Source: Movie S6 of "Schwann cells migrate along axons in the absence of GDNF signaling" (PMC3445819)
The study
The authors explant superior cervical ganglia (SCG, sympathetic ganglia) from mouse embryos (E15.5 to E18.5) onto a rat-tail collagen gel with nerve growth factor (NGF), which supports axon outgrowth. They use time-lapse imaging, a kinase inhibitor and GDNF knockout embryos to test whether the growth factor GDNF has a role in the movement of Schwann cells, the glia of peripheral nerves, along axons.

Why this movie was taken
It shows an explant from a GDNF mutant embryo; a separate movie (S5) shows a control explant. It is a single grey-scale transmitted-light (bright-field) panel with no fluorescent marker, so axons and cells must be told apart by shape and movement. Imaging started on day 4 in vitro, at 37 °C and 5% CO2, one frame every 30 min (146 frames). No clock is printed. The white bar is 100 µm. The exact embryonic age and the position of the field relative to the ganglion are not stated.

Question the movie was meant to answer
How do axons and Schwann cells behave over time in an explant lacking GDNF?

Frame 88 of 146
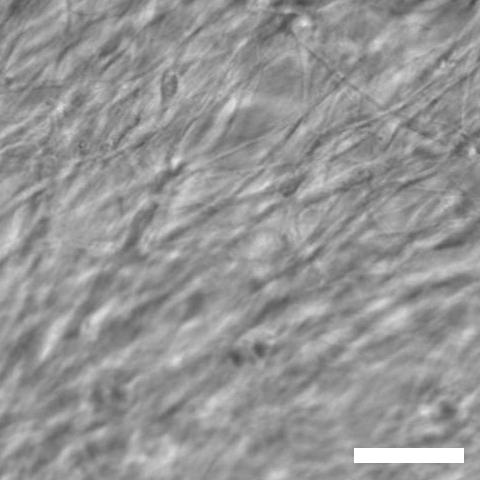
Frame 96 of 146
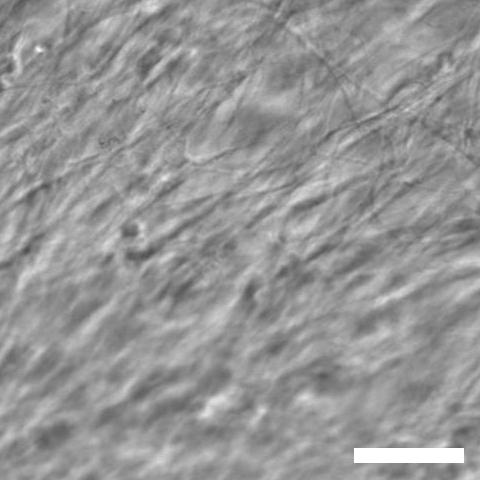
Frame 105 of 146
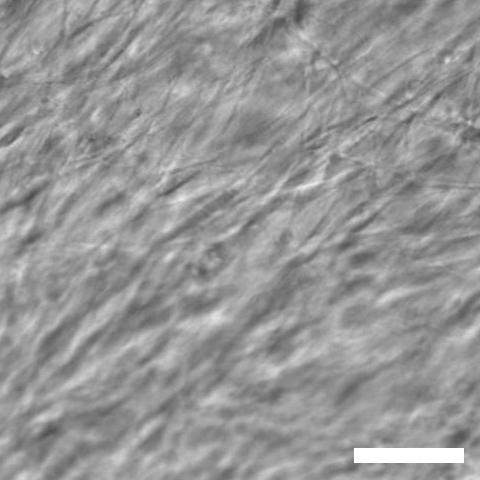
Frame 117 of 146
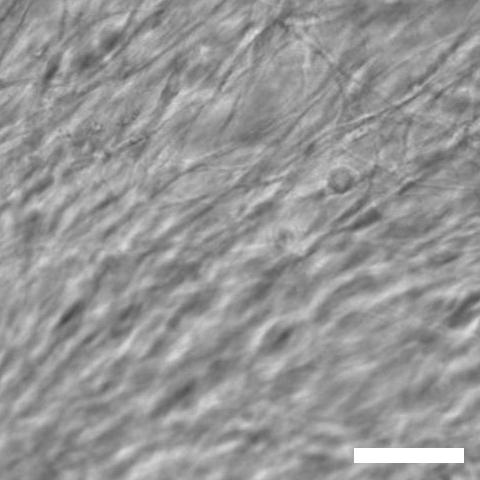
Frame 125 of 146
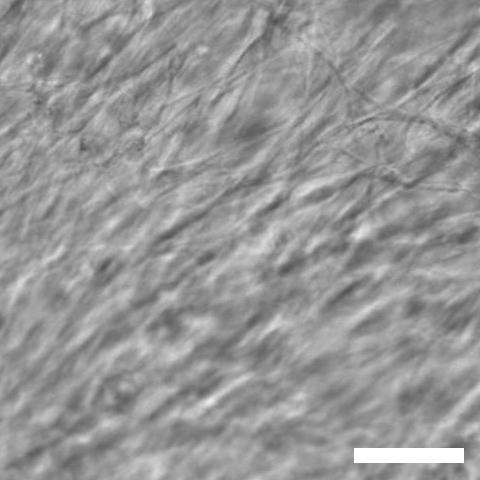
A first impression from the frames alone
The crossing fibre repeatedly bends, straightens and changes its apparent junction near active cells. Seen and recorded: the fibre is straight near frame 88, bends with its junction farther inward by about 96, is straight again by about 99, bends by 117, continues as an outward arc by about 121, then returns to a nearly straight segment by about 132. Established: cells and growth cones exert traction, and axons under tension straighten. Inference: attachment, withdrawal and rounding of cells may reset tension in living axons, making glia-like cells architects of the network. Axon zippering by adhesion could do this without cells.

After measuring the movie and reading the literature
The bending fibre is mostly two forked fibres
What looked like one nerve fibre repeatedly bending and straightening is at least in part a fork of two fibres seen alternately, with real sideways shifts of only about 10 micrometres whose cause is unknown.

What speaks against my reading comes first. In 10 of 44 frames (119-128) the straight outer limb cannot be told from the empty space beside it, so a brief true detachment then is not excluded. The experiments that would settle the cause, a focal series, laser cutting or removing single cells, cannot be run on this file.

The first reader saw one fibre crossing the upper bundle bend, straighten and shift its junction, and proposed that glia-like cells reset axon tension. The appearances are there: straight near frame 88, ending inward at 96, straight at 99, arched at 117-124, straight by 132. No duplicated frames or loss of sharpness explain them.

Enlarged frames show a fork with two limbs, an outer one meeting the bundle near x=388 and an inner one near x=350. I fixed the fork and let the far end sweep along the bundle. One bending or zippering fibre should give a single moving track. Instead there are two tracks with a gap. Over frames 89-132 the outer limb beats its null in 42 of 44 frames, the inner in 23 and both in 22. Both are present at the first bend (96), at the start of the second (117-118) and at the later straight stage (129-132). The first bend is therefore best explained by two fibres, which is the refuting condition the reader named. The second is probably the same, with a blurred body over the outer limb, but is less secure.

Some movement is real. The outer end creeps about 13 µm between frames 88 and 109; my earlier fixed search had hidden this. The inner limb shifts about 9 µm and returns between 116 and 131, and the trunk shifts similarly around 104-107. A body lies beside the inner limb as it moves, yet position and the blob measure do not correlate (r = 0.15). Pulling by cells, axon adhesion and slow gel motion remain open.

Of five other movies, one has a comparable event: in control S3 one fibre is bent with a cell on it and about 5 µm straighter once the cell has moved. Forks sampled in S4 were steady; S5 was unusable for this.

The source paper describes S6 only as normal growth and migration, and Figure 6 has stills. The nearest known work is axon zippering in olfactory explants (PMC5478281). Nothing new is established: for this one fork in one explant, the finding is chiefly two fibres joined into one by eye.

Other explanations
1. Cell traction bends and re-tensions one fibre. First bend: about 5%, since both limbs coexist. Second: about 15%, as 119-128 is unresolved. For the residual 9 µm inner shift about 35%: a blurred body is beside it, but limb position and the local blob measure hardly correlate (r = 0.15); that measure was not validated on a known case, so it is weak evidence.
2. Zippering or unzippering. Known in olfactory explants. No sweeping line is seen, but the outer end creeps about 13 µm over frames 88-109, which zippering could give. About 5% for the first bend, 20% for the second, about 25% for the small shifts.
3. Gel or culture drift: summed shift up to 9 px, poorly determined; trunk and inner limb move at different times, against pure drift. May contribute to the small shifts.
4. Duplicate or spliced frames: no duplicates found.

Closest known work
PMC5478281 (passages opened), the nearest: axon zippering in mouse olfactory explants. Same: networks with forks and moving vertices set by adhesion against tension; a travelling ensheathing cell is outlined in one figure. Differs: planar substrate, olfactory axons, and no test of migrating glia as the cause in the passages read. What would be left as new, reversible displacement of sympathetic axon forks by passing Schwann cells, is not shown here.
PMC3241675 (passages opened): similar SCG explant time-lapse; Schwann cell migration, proliferation and death; nothing on fibre bending in the passages returned.
PMC4699001 (not opened): zippering abstract. PMC4532915 (not opened): tension-driven axon assembly.
Searches for glia pulling axons gave no direct match in titles or openings.

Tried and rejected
Fixed-range limb search: kept only as a first look, because its end range was bounded; replaced by the free-end sweep, which weakened the claim for 119-128. Drift as the sole cause: poorly determined. Kymographs at four heights: an inner and an outer line. Limb position against local blob measure: r = 0.15, no support. Frames 102-113 re-viewed: straight limb continues in most while a body passes the fork. S4 and S5 searched for reversible bending: none followed convincingly.

